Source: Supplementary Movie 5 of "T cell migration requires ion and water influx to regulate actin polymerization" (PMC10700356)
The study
The authors use mutant mouse T cells and inhibitors to test what the kinase WNK1, ion co-transporters and water channels do in T cells moving in response to the chemokine CCL21.

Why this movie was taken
It compares F-actin lying close to the plasma membrane under three treatments. Naive mouse CD4+ T cells migrate on ICAM-1 under agarose with CCL21. They express two membrane-tethered probes: GFP-CaaX, which marks the plasma membrane evenly, and MPAct-mCherry, which also binds F-actin within about 10 nm of the membrane. The colour shows the MPAct/CaaX ratio (yellow high, blue-black low), a measure of membrane-proximal F-actin. Panels, left to right: Vehicle; SLC12A2i (bumetanide, blocks the ion co-transporter SLC12A2); AQP3i (DFP00173, blocks the water channel AQP3). Confocal microscopy, one frame every 15 s; printed clock (min:s) runs from 00:00 to 02:15. Scale bar 5 µm.

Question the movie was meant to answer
How is membrane-proximal F-actin distributed around the cell during migration, and does it differ between treatments?

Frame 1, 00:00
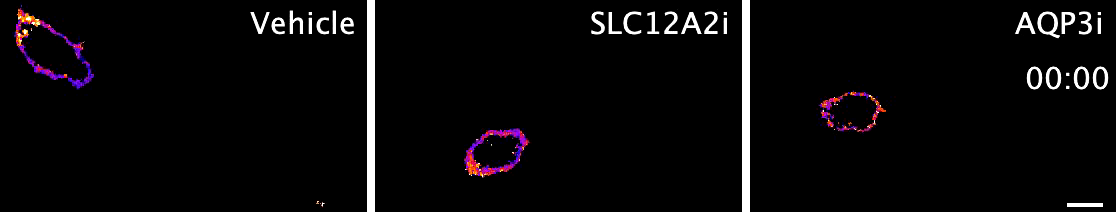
These naive CD4+ T cells are crawling between agarose and ICAM-1. CCL21 acts through CCR7 to drive actin assembly and activate LFA-1, which grips ICAM-1; actin growth pushes the front while myosin contracts the rear. Filaments tied to the membrane, partly through ezrin-family linkers, stiffen the cortex, and in other migrating cells membrane-proximal F-actin is depleted where the membrane protrudes. SLC12A2 brings in Na+, K+ and Cl−, and water can follow through channels such as AQP3. The experiment probes whether this influx helps separate membrane from cortex, perhaps making room for filaments to grow at the front.

The vehicle cell is already polarised: it is elongated, about 14 µm long, and its MPAct/CaaX ratio is highest at one tip and low around the opposite end, so membrane-proximal F-actin is concentrated at one pole. By analogy, the low end is probably the front, but only movement can confirm that. The SLC12A2-inhibited cell is shorter and more oval; it too has a high-ratio patch at one end, but the far end keeps patches of intermediate to high ratio. The AQP3-inhibited cell, also compact, has high-ratio patches scattered around its edge, including both ends, without one clear depleted pole. With one cell per treatment, these differences are only suggestive.

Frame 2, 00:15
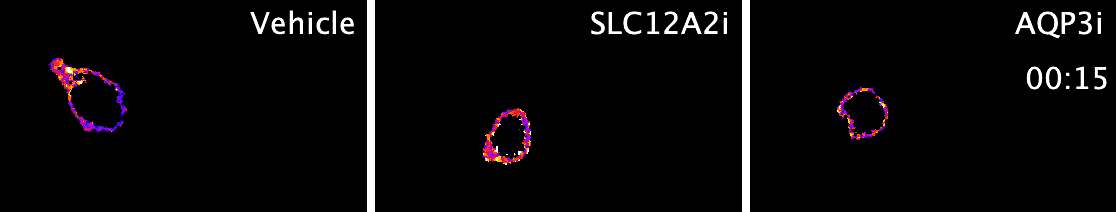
The vehicle cell's polarity now has a direction: its low-ratio end leads, confirming that membrane-proximal F-actin is depleted at the front. In 15 s the cell advances about 8 µm, and its leading half broadens while keeping a low MPAct/CaaX ratio. The trailing end narrows into a knobbed tail, a uropod, where the ratio stays highest. Myosin contraction probably squeezes this rear and drives the body forward, while weaker membrane–cortex attachment may let the front expand. The ratio shows only filaments next to the membrane, so a low front does not mean little F-actin overall.

The SLC12A2-inhibited cell shifts only 2–3 µm, becomes more compact, and its ratio rises around the whole outline, the advancing end included, so its front–rear contrast weakens. The AQP3-inhibited cell moves still less and rounds up, with patches around its edge and a shallow indentation on one side. Less front depletion accompanies slower movement in both, as expected if ion and water entry helps free the front membrane, but one interval cannot establish cause.

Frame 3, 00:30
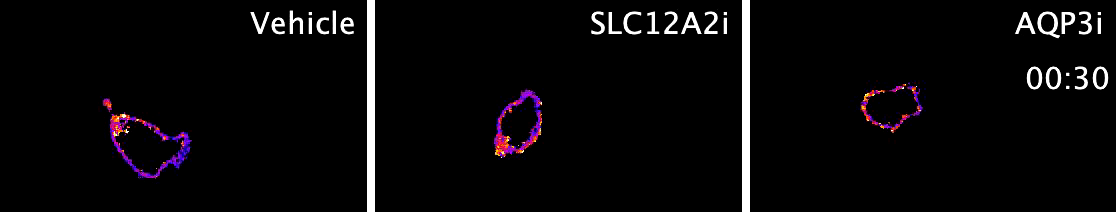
The vehicle cell keeps migrating with a stable front–rear split, advancing about 10 µm, or two-thirds of its length, in 15 s. Its front extends a new flared lobe with a low MPAct/CaaX ratio, so the region short of membrane-proximal F-actin is renewed as the cell advances. The uropod thins to a knob joined to the body by a neck that is barely visible in this plane. The knob travels about as far as the front, so the tail is being towed along rather than held back by its adhesions. High-ratio patches persist at the tail base.

Both inhibited cells now look more polarised. The SLC12A2-inhibited cell's ratio falls back around its outline, most clearly at its narrowed advancing end, leaving the rear brightest. The AQP3-inhibited cell speeds up to about half its length and extends small projections from a lower-ratio front, leaving more of the bright patches behind. The earlier lack of front depletion was therefore not fixed: blocking either protein does not abolish this polarity. Any effect may lie in its degree or persistence, and residual or alternative ion and water entry could sustain it.

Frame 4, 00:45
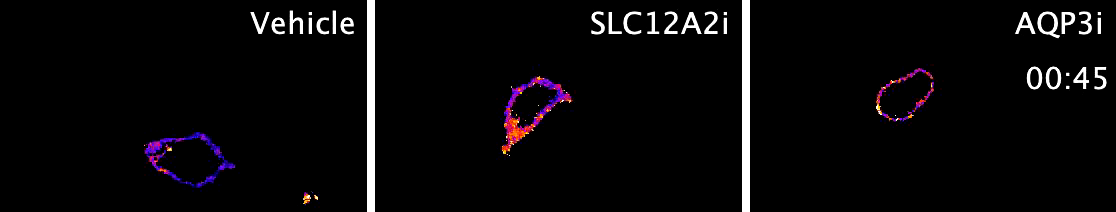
The vehicle cell has taken in its tail: the knob and thin neck are gone, nothing remains where they were, and the back is now compact. Myosin may have pulled the knob into the body, although it could have left the focal plane. Looped membrane in the rear may be slack from that retraction. The cell advances about half its length behind a small, low-ratio tip. The MPAct/CaaX ratio falls around the whole outline, front and flanks as well as rear, yet the rear still reads about twice the front on the displayed scale. Membrane-proximal filaments may be lost or detached across the cell while its polarity persists; a small focal shift could contribute.

The SLC12A2-inhibited cell stretches: its front broadens and advances while its high-ratio rear tip barely moves and is drawn into a cone. It can therefore protrude, but rear release lags for now. The AQP3-inhibited cell moves about a quarter of its length, losing its projections and becoming a smooth oval. Its leading edge carries slightly more signal than before but stays below the rear, so it keeps a shallow polarity as it smooths.

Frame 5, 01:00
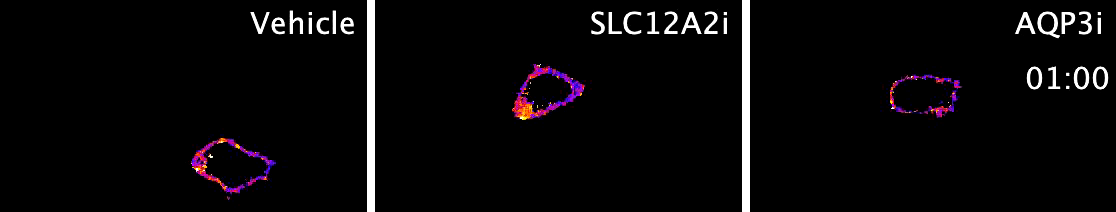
The vehicle cell regains membrane-proximal F-actin after taking in its tail. It advances another half-length or so while the MPAct/CaaX ratio rises across the compact rear and along both flanks and recovers more modestly at the pointed front, which stays lowest. The low ratio at 00:45 was therefore transient; new filaments, or cortex swept rearward as the cell advances, could replenish the membrane-proximal layer behind the front.

The SLC12A2-inhibited cell now releases its lagging rear. The drawn-out tail shortens into a blunt end that moves about twice as far as the front, so the cell becomes more compact. Its highest ratio stays packed in that end, consistent with myosin pulling on a dense, membrane-attached cortex, while the leading tip is mostly low. Retraction was delayed, not blocked.

The AQP3-inhibited cell lengthens slightly as its front outpaces its rear and small projections return. Its ratio falls around the outline and most at the leading face, the lowest that edge has been, although intermediate patches remain on the projections. Front depletion here coincides with renewed protrusion, so this cell too can pair the two.

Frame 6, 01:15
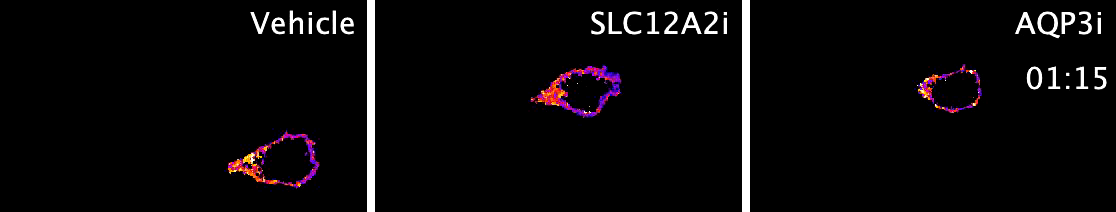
The vehicle cell starts a second stretch of its crawling cycle. Its front advances about half a cell length and broadens into a blunt leading edge, while the rear lags slightly and narrows into a new uropod, where the MPAct/CaaX ratio climbs steeply. The front rises a little too but stays far below the rear. A tail has re-formed within 30 s of the last retraction, so adhesion, stretching and release may repeat. Because CaaX corrects for the amount of membrane, crowded tail membrane alone should not explain this high ratio; the uropod probably holds dense, membrane-attached F-actin.

The SLC12A2-inhibited cell enters a similar stretch: its front moves about twice as far as its rear and pushes out a ruffled, mostly low-ratio lobe, while the high-ratio rear is drawn into a cone. It can thus make a depleted protrusion without full SLC12A2 activity.

The AQP3-inhibited cell shortens as its rear catches up and narrows into a cluster of bright patches. Its front becomes smoother, with one small spike left at a corner, and patches return along it, so the depletion seen at 01:00 does not last. Its advance remains the smallest of the three.

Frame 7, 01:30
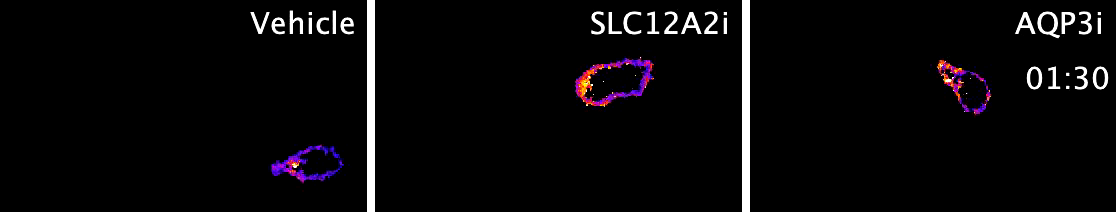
The vehicle cell pulls its rear in again: the back advances nearly half a cell length while the front gains about a quarter, shortening the cell. The body narrows too, so its outline encloses about 45% less area in this plane. Either the cell has changed shape, becoming taller or spreading less, or the plane now cuts it at another height; one plane cannot show a volume change. As at 00:45, the MPAct/CaaX ratio falls around most of the outline, perhaps through filament disassembly or detachment, but here a different plane is a real alternative. The terminal knob is low, and the bright focus at the tail base lies over 1 µm inside the outline. It may be folded, actin-lined membrane or an acidic compartment, where GFP is quenched while mCherry still shines (as in lysosome reporters, PMC6961211).

The SLC12A2-inhibited cell releases its drawn-out tail into a rounded rear with a dense high-ratio crescent, probably where myosin contracts. Its squared front stays mostly low, and it advances at least as far as the vehicle cell, so slower movement is not constant under this inhibitor.

The AQP3-inhibited cell turns, swinging its rear into a knobbed, high-ratio tail behind a smooth, low-ratio body. This is its clearest polarity yet, but it makes little forward progress.

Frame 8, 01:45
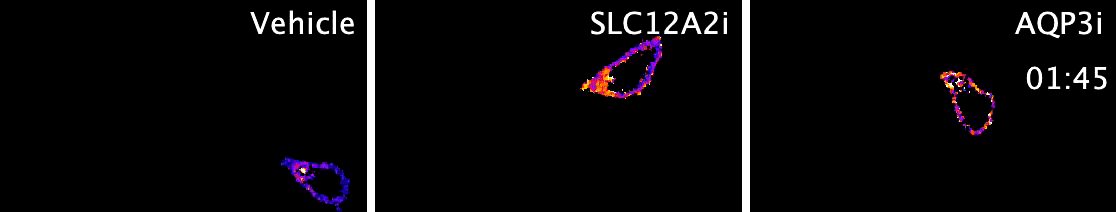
All three T cells now steer as well as advance, probably by shifting protrusion to another part of the front while the uropod follows. The vehicle cell's front swings sideways by roughly half its width and its tail pivots behind. Its MPAct/CaaX ratio stays low around nearly the whole outline, and the bright focus persists inside the tail base. Unlike at 01:00, the rear has not rebuilt its membrane-proximal F-actin within 15 s, so that recovery is not a fixed step of each cycle; bleaching or focus could contribute. The rear still reads about twice the front, so polarity survives the low overall level.

The SLC12A2-inhibited cell extends one corner of its squared front by about a third of its length while the other corner barely moves. Its rear hardly advances and narrows into a high-ratio cone. The front stays mostly low apart from small patches, so this cell now shows the widest front–rear difference, though proportionally it is no larger than the vehicle's.

The AQP3-inhibited cell moves its front about twice as far as its rear, yet patches return around its whole edge. The clear polarity at 01:30 was therefore brief, and strong front depletion is not required for advance.

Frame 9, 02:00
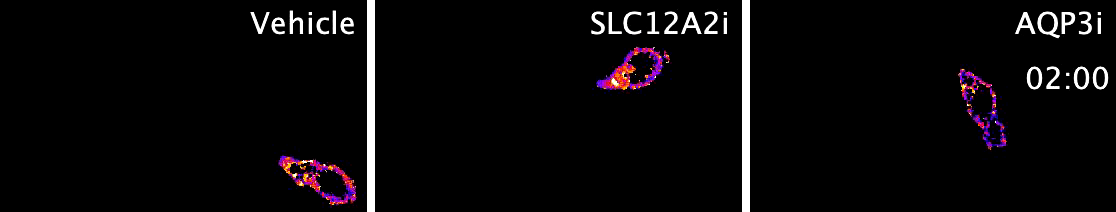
The vehicle cell regains membrane-proximal F-actin while its advance nearly stalls. Its rear stays almost in place and its front creeps forward, lengthening the cell, as the MPAct/CaaX ratio rises by a similar amount at rear, flanks and front. That recovery rules out bleaching as the main cause of the low signal at 01:45, and it comes without the outline widening again, so a return to the earlier plane does not readily explain it. Patches now reach the front and the front–rear contrast is the weakest this cell has shown, so reattachment of cortex to membrane at the front may accompany the stall.

The SLC12A2-inhibited cell withdraws the corner it had extended and pulls its rear up, becoming shorter with a rounder front. Signal also increases at that front, so depletion fades where protrusion has stopped. A separate fragment just ahead is probably protrusion connected outside the focal plane. High signal fills the tail base while the tip is now low, the arrangement seen in the vehicle cell at 01:30.

The AQP3-inhibited cell straightens and pushes a small, low-ratio lobe beyond a narrow waist. This could be a bleb, where membrane lifts off its cortex, or a thin lamella; either way, local front depletion remains possible under AQP3 inhibition.

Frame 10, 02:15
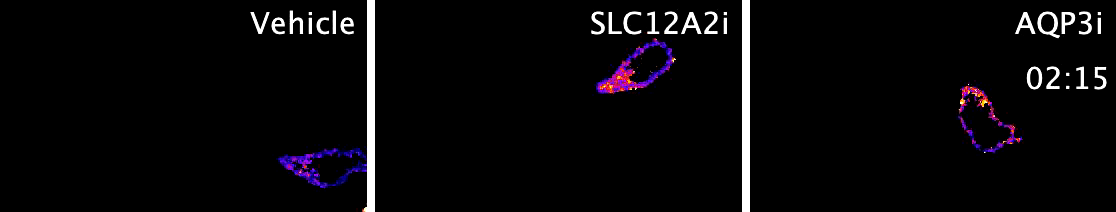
The vehicle cell resumes protruding as membrane-proximal F-actin falls again. Its uropod tip stays put while the body swings about it and the front pushes a narrower lobe out of the field, so its full advance cannot be measured. The MPAct/CaaX ratio drops around the visible outline to its lowest level, leaving only modest patches in the rear. Earlier falls accompanied rear retraction; this one does not, so retraction is not required for the loss. The visible outline does not shrink either. Broad cortical detachment or disassembly could favour protrusion, though focus may contribute.

The SLC12A2-inhibited cell holds its rear while its front creeps forward. Its ratio also falls around the outline, by about a third, and its front becomes the most depleted it has been. Signal remains highest in the tail, as a core that now reaches almost to the tip within a lower-ratio rim. A whole-outline fall is therefore not confined to the vehicle cell.

In the AQP3-inhibited cell, the body flows into the low-ratio lobe: the waist disappears and the rear, capped with high signal, catches up. A side projection carries high patches, so protrusion and depletion are not strictly matched. Inhibition permits polarity in both cells; one cell per treatment cannot establish a difference in degree.

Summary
CCL21 polarises these T cells. Actin growth probably pushes out the front, integrin grips ICAM-1, and myosin probably pulls in the rear. In the vehicle cell, membrane-proximal F-actin is low at the leading edge and high in the uropod (00:15–00:30, 01:00–01:15). The cell retracts its tail (00:45, 01:30) and re-forms it between (01:15). Its ratio falls around most of the outline at 00:45 and again at 01:30–01:45, recovers at 01:00 and 02:00, and falls once more at 02:15. Rear still exceeds front during the low phases; the contrast is weakest at 02:00, when the cell stalls.

The SLC12A2-inhibited cell starts with intermediate-to-high patches at both ends, strongest at 00:15. It then develops a mostly depleted front and a dense, high-ratio rear, clearest at 01:30–01:45 and 02:15. The AQP3-inhibited cell alternates between patches around its edge (00:00–00:15, 01:15, 01:45) and a more depleted front (01:00, 01:30, 02:00–02:15). By 01:45, net displacement is roughly 40 µm for the vehicle cell, 20 µm under SLC12A2 inhibition and 15–20 µm under AQP3 inhibition. Less ion or water entry could slow protrusion, but this movie does not measure that entry.

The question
The movie answers this partly. Membrane-proximal F-actin is unevenly distributed, with a low-ratio front and a high-ratio rear, shown best by the vehicle cell at 00:15–00:30. A low front does not mean little actin: in another movie of this study, LifeAct is strongest just behind the leading edge of a vehicle cell. Early on, both inhibited cells show less front depletion (00:00–00:15), and the AQP3-inhibited cell loses it again at 01:15 and 01:45. This fits a role for ion and water entry in separating membrane from cortex at the front; water flux through AQP9 is proposed to do this in other cells (PMC3616121). However, the SLC12A2-inhibited cell is strongly polarised at 01:45 and 02:15, with a rear roughly twice its front on the displayed scale, like the vehicle cell then. Neither inhibitor abolishes polarity, so a treatment effect on its degree needs ratios measured along the outlines of many cells.

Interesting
First, the vehicle cell's ratio falls and recovers around most of its outline (00:45–01:00, 01:30–02:15), and the SLC12A2-inhibited cell shows smaller swings (up at 00:15, down at 02:15). The cortex may detach and reattach across the whole cell. The vehicle outline's area drops by nearly half at 01:30, so the plane may have shifted then. Yet the ratio falls at 00:45 and 02:15 with little change in area and recovers at 02:00 while the outline is still small, so focus alone is a poor explanation. Confidence is low to moderate. Fast volumetric imaging with an ezrin reporter and a freely diffusing membrane-bound mCherry control would test this.

Second, signal fills the rear interior rather than only outlining it (vehicle 01:15; SLC12A2-inhibited 01:15, 02:15), and a bright focus sits inside the vehicle tail base (01:30–01:45). The uropod may store folded, actin-lined membrane that later feeds the front; another movie of this study shows membrane dye packed in the rear of all three treated cells. I am fairly confident of the pattern but not of the storage role. A thin tail seen at a grazing angle could look similar, and acidic endosomes could raise the ratio by quenching GFP. Electron microscopy, photoactivated membrane tracking and a lysosome dye would help.

Third, the AQP3-inhibited cell carries high patches on a side projection at 02:15. It may be a different type of protrusion, or one stalling or retracting. Confidence is low; imaging every 1–2 s with a total F-actin probe, comparing edge speed with local ratio, would distinguish these.

